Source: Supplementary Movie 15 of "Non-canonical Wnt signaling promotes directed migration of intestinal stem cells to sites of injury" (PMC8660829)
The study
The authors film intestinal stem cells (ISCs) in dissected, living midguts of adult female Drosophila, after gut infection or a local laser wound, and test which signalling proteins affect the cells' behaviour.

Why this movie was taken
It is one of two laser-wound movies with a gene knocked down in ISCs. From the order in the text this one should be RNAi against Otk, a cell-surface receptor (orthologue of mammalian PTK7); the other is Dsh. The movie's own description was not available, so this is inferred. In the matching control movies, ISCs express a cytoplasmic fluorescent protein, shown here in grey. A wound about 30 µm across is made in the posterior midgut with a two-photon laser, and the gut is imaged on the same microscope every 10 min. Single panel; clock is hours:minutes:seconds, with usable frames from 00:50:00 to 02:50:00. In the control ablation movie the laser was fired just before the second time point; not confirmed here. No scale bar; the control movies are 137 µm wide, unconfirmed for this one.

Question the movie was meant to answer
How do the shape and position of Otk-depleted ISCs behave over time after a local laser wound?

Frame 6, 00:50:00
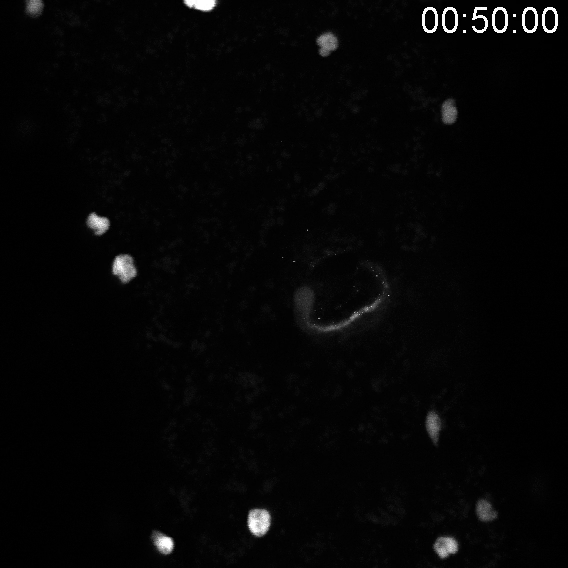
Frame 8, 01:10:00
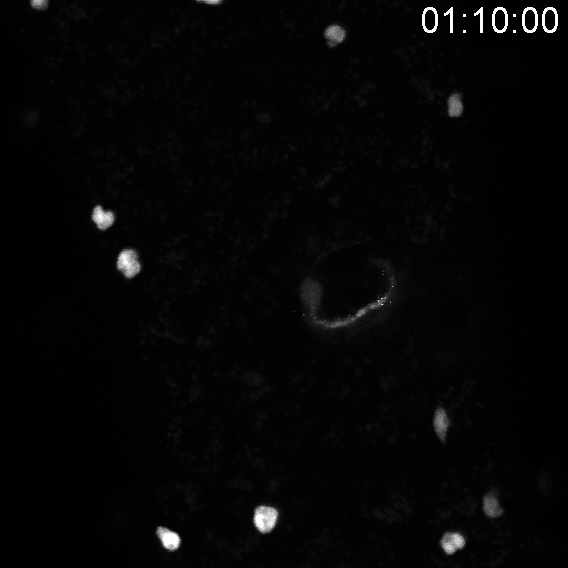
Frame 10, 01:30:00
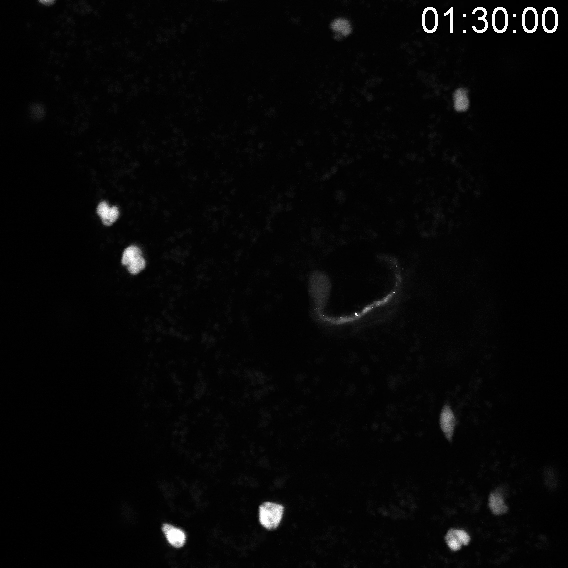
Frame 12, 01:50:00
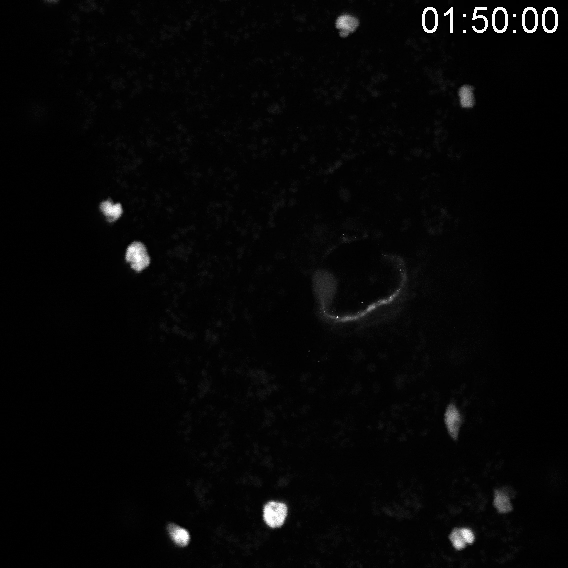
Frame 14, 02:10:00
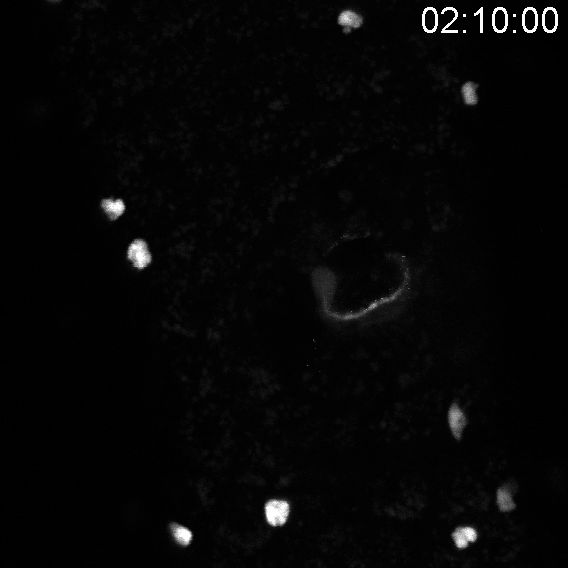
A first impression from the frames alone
Enterocytes keep spreading away from the wound for two hours, and the spread decays with distance. Seen: traced by their granular autofluorescence, enterocytes about 30 µm from the wound move away from its bright rim by about 4-5 µm above it and 2-3 µm to the left and below (assumed scale), but only about 2 µm at 50 µm. The opening itself hardly changes. Uniform stretch of the explant would grow with distance, so the source is probably local. Fast elastic recoil should finish within minutes, so a drift lasting hours points instead to swelling or flattening of damaged enterocytes, slow viscoelastic relaxation, or bulging in depth. Such a field would carry ISCs away from the wound, so migration would be underestimated unless measured against neighbouring enterocytes.

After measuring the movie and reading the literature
Ring of tissue around gut wound slowly expands
In one of five laser-wounded fly guts filmed, the tissue bordering the wound gained area for at least two hours and pushed its neighbours outward, while most of the wound rim stayed in place.

No z-stack, membrane marker or second Otk gut was available, so the cause and any role of Otk are untested, and the effect is absent from the four other laser wounds I opened. What follows concerns one gut.

In that gut the tissue bordering the wound gains area and pushes its surroundings outward. I tracked the granules that fill the enterocytes. Relative to the rim, tissue 22-29 µm out moved 4.6 µm up, 3.3 left and 2.4 down between frames 6 and 18, and less farther away, though to the left there is no decay beyond 30 µm. The field falls as 1/distance, as from a point source (90% of variance; uniform stretch 71%). Area strain is +14% at 20-28 µm and about zero beyond 36 µm. A blind search puts the source on the wound. Bootstrapping, dropping any sector, and every time window agree.

Stem cells confirm the direction: 7 of 7 moved outward, and 8 of 8 pairs across the wound ended longer than before the shot, by 6.6 µm on average, against 0.1 µm for same-side pairs. This is not recovery from collapse. Alone, though, stem cells barely separate a source from uniform stretch.

Lower and lateral rim points moved under 0.7 µm, which disfavours slow recoil, but the upper rim moved 1.1-1.4 µm and part was lost. Swelling or flattening of damaged enterocytes is my preferred cause. Granule-poor patches widen above and to the lower left, but measured granule loss is strong only above. Unfolding of a curled margin remains possible.

The Dsh wound is a sound negative: source -6 µm², with a planted 95 µm² recovered as 83. Control, LGK974 and TAPI-1 rest on 6-14 stem cells each, which drew together, partly through general shrinkage; control granules failed their positive control.

The warning about underestimated migration is therefore weak. Stem cells were carried 0.7-3.6 µm here, against shifts towards the wound of mostly several to 20 µm over 4.5 h in Supplementary Fig. 2B, and elsewhere the bias is absent or inward. Measuring against neighbouring enterocytes is still sensible.

Figures 1, 2 and 4, Supplementary Figs. 2 and 4 and the passages read report stem cells only. The nearest paper opened, on zebrafish skin, describes brief swelling and motion towards wounds. The literature search was short.

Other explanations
1. Uniform stretch or relaxation of the explant: fits worse (71% vs 90%), in every window and with each sector dropped. For: adding affine terms improves the fit (90 to 93%) and lowers the source by 18%; the 9 ISCs alone barely separate it from a source (rms 0.68 vs 0.63 µm). Main cause 0.04; minor contributor likely.
2. Focus or tilt on a curved tube: gives broad affine-like fields, as in Dsh (affine 75%, source 1%), not a source on the wound. For: some cells near the edge fade, and no z-stack exists. 0.07.
3. Unfolding or doming of the wound margin: the round wound became bean-shaped between frames 2 and 3, so slack may exist; projection cannot exclude it. About 0.27.
4. Slow viscoelastic recoil: outward, slowing, and an opening hole also gives 1/r. Against: lower and lateral rim points moved under 0.7 µm while tissue near 30 µm moved 2-4 µm. For: upper rim moved outward 1.1-1.4 µm, top arc untracked, and ISC pairs widened soon after the shot (+2.6 µm by frame 3). 0.1.
5. Tracking artefact or granule transport: 7 of 7 ISCs also move outward. 0.02.
6. Recovery from inward collapse: against, 8 of 8 cross-wound ISC pairs were never shorter on average than before the wound. 0.02.

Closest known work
PMC7721437 (opened by keyword) is the nearest: zebrafish tail-fin wounds, tissue motion mapped against distance; cells swell about 50% in hyposmotic medium and shrink over about 15 min; main motion TOWARDS the wound. Left as new: an outward, hours-long 1/r field around a fly gut wound, in one gut.
PMC8660829 (source, opened by keyword plus figures): same movie; ISC behaviour only.
Abstract openings only: PMC11393741 (oncosis, swelling cell death), PMC10366990 (laser-cut recoil in fly embryos), PMC6277200 and PMC6761285 (fly midgut imaging and wound stress). None of these openings describes such a field.

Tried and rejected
Control-movie granules: a planted 95 µm² source was not recovered cleanly (-90 to +15, wrong centre), so not used as a negative. Dsh scan gives a spurious edge source (R2 0.51), better explained by affine strain (0.75). One centre in the unwounded gut gives +50 µm² (27 with affine terms) on sparse tracks, other centres -4 and -27 with affine: uninformative. Undamaged-gut attempts in checks failed through a NaN threshold; a check failed and was rerun as a check. An earlier version of this report called the smooth ring a match all round; a check supports it only above the wound.

